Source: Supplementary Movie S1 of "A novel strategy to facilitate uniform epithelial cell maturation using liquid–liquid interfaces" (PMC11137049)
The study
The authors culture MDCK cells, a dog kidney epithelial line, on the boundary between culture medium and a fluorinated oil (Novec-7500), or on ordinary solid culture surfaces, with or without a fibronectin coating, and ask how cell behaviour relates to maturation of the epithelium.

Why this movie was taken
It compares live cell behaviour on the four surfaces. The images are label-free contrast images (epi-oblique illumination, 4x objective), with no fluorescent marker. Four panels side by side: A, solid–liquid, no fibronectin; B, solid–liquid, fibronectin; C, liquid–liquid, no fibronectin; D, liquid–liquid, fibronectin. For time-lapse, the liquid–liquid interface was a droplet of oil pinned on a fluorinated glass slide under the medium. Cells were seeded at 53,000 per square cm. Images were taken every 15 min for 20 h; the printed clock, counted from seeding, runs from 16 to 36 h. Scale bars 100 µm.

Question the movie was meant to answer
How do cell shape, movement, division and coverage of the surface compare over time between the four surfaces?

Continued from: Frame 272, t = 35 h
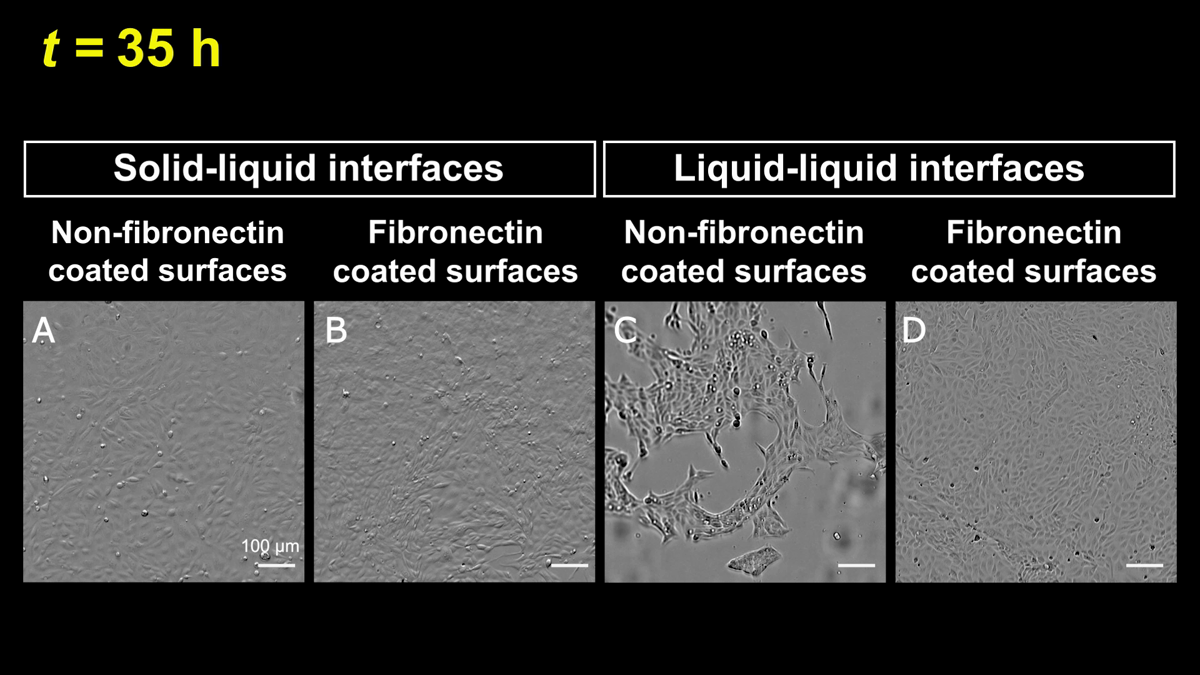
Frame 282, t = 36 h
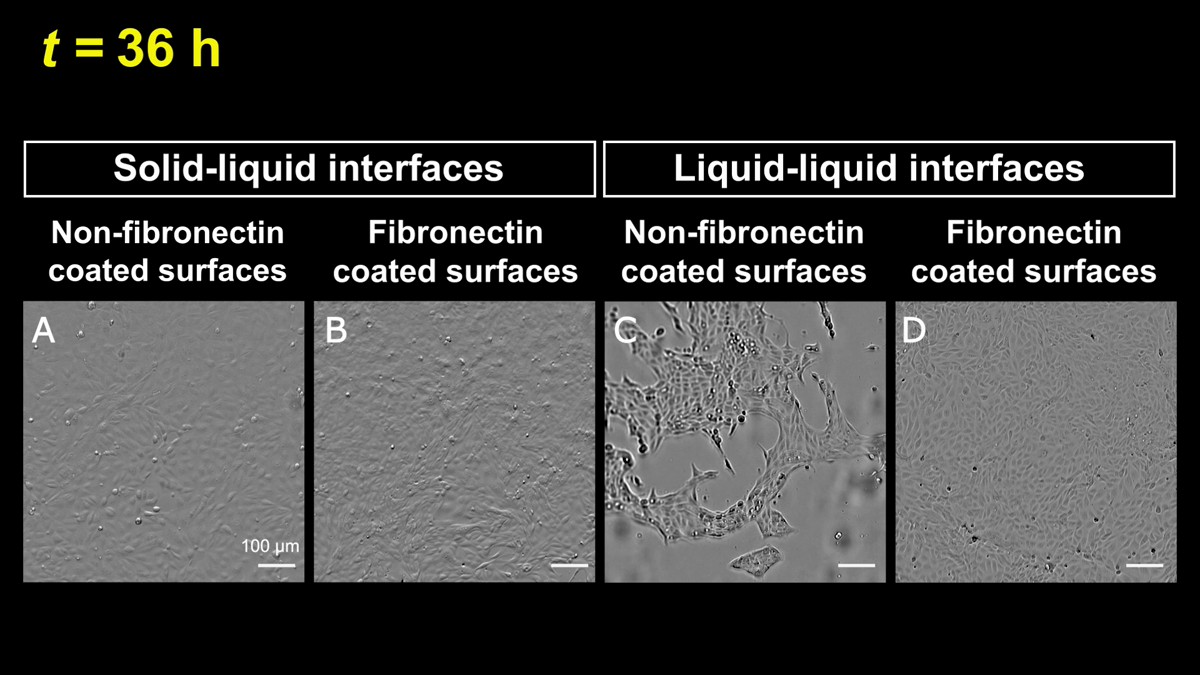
On bare oil, MDCK cells lose the bridge they had held for about an hour. The chain from the right-hand strand to the upper group's corner stretches thin, then parts and pulls back to a shorter, beaded tip. It leaves a two-lobed body beside the corner, either newly divided daughters or cells that lost anchorage. The long spindle near the upper edge also draws in to a compact, beaded chain. Both changes fit contraction exceeding weak anchorage. Rounded cells appear along the left island's lower edge, and one dark one persists; mitosis or lost adhesion could explain them. The island's prong stays unanchored, and the large gap remains open.

Fibronectin-coated oil has closed its small hole and keeps a packed sheet, so at this seeding density supplied ligand, rather than a solid support, probably makes the difference to coverage on oil. On fibronectin-coated solid, elongated cells close the lower-right gap, completing that sheet as well. Uncoated solid changes little.

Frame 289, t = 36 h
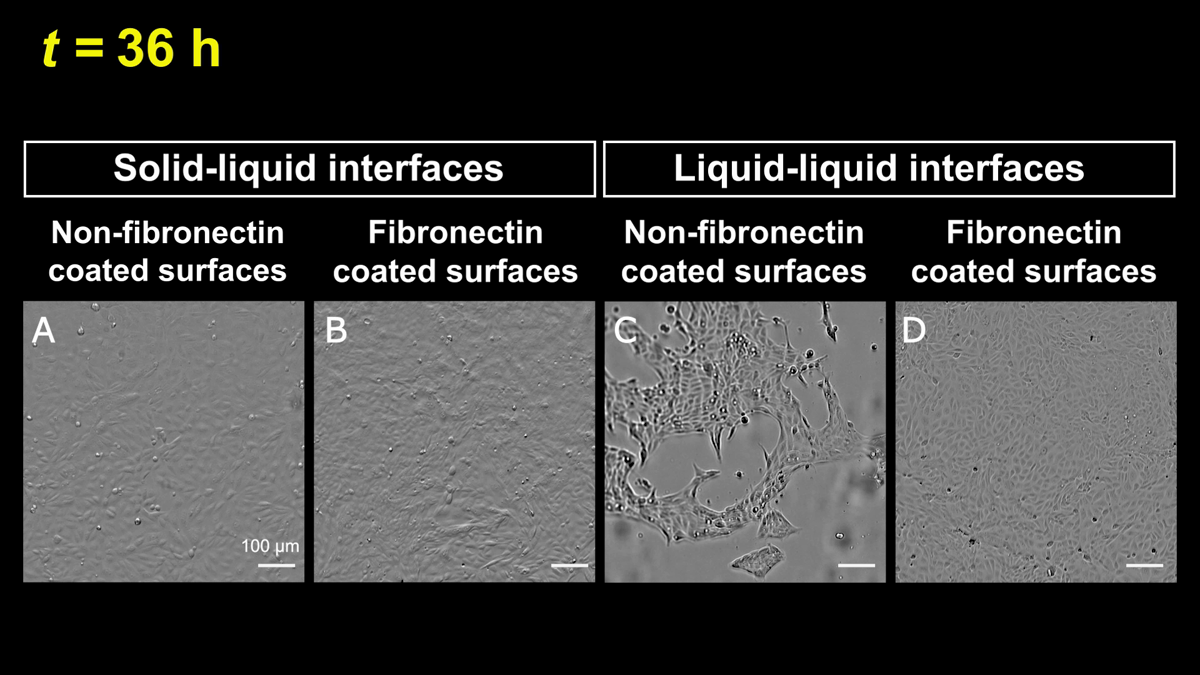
On bare oil, the left island loses the prong it had been extending into the large gap. Its far end breaks away as a small, isolated cell that becomes compact, while the cells behind it shorten into two or three tapered spikes. Contraction toward the island, with no firm foothold at the tip, probably pulled the chain apart. At the island's far corner, a rounded tip re-extends as a pointed process toward the lower group, so failed anchorage at one site does not stop protrusion at another.

Beside the upper group, the pair of round bodies gives way to one dark, round cell against a corner that grows a fine spike; the other was probably recaptured, or was lost. A free spindle further out rounds up, through lost adhesion or mitosis. The dark round cell on the island's lower edge stays undivided, leaving mitosis unproven.

Fibronectin-coated oil stays closed, and both solid surfaces change little. At 36 h, bare oil still supports living, contractile cells but not a complete sheet.

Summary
MDCK cells build a sheet by gripping matrix through integrins while cadherin junctions share actomyosin tension between neighbours. On fluid oil, a protein film probably has to supply the resistance that a solid provides. At 16 h, cells covered about three quarters of the field on both fibronectin-coated surfaces, and they closed their gaps at much the same pace: roughly 8% was open at 23 h and under 4% at 26 h on each. Coated oil then finished slightly sooner. Its lower gap closed by 29 h and its last corner gap by about 33 h; small holes opened at 34–35 h and closed again by 36 h. Coated solid closed its lower-right gap only at 36 h. On uncoated solid, the many round cells of 16 h were much fewer by 23 h; thin, flat cells spread slowly and formed a nearly continuous layer by about 35 h, after a patch of cells contracted and rounded around 28–29 h. On bare oil, islands joined by strands kept making and losing contacts, yet cover rose from about a quarter to about three fifths as groups enlarged and merged. Gaps with concave, probably tensed edges still remained at 36 h.

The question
The movie answers this partly. Coverage differs most between bare oil and the other three surfaces, all of which become nearly or fully covered by 36 h; the uncoated-solid figures are less certain because flat cells have little contrast. Shape differs: cobblestone-like on coated oil by 36 h, more elongated and streaming on coated solid, flat and often elongated on uncoated solid, and islands with strands on bare oil. Movement on the two coated surfaces is more alike than shape suggests. Cells move at roughly 9–12 µm/h on both, and neighbours move together only over short distances, with almost no shared motion beyond about 130 µm; coated oil is at most slightly more coordinated in the first ten hours. Uncoated solid is slower, about 7–8 µm/h. Bare oil shows repeated reaching and retraction. Division sequences can be seen on all four surfaces, but rates are not comparable because most rounding is ambiguous. Only one field per surface is shown.

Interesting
First, at 36 h cells look more polygonal on fibronectin-coated oil than on fibronectin-coated solid, although they covered the surface at similar speed. A yielding interface may favour junctions, but ligand density, packing or image contrast may differ. I am moderately sure of the shape difference, less of its cause. Matched fibronectin and cell densities, with E-cadherin, ZO-1 and vinculin staining, would test it.

Second, bare-oil groups more than double their cover between 16 and 36 h without supplied ligand. Cells may be depositing their own matrix and strengthening the film; keratinocytes deposit laminin on protein films over this oil, and whether that stiffens the film is untested [PMC9869332]. Division, visible on bare oil at 32–35 h, and cell arrival could also contribute. I am fairly sure of the expansion and unsure of the mechanism. Fibronectin and laminin staining, integrin blocking, interfacial rheology and nuclear tracking could separate these.

Third, many bare-oil cells round and flatten again, and bridges form, hold for about half an hour to an hour or more, and break. Contraction may repeatedly exceed anchorage strength. I am confident of the cycles, moderately so of the cause. Low-dose blebbistatin, laser cutting of strands, and tracer beads in the film, with histone and death reporters, would test it.

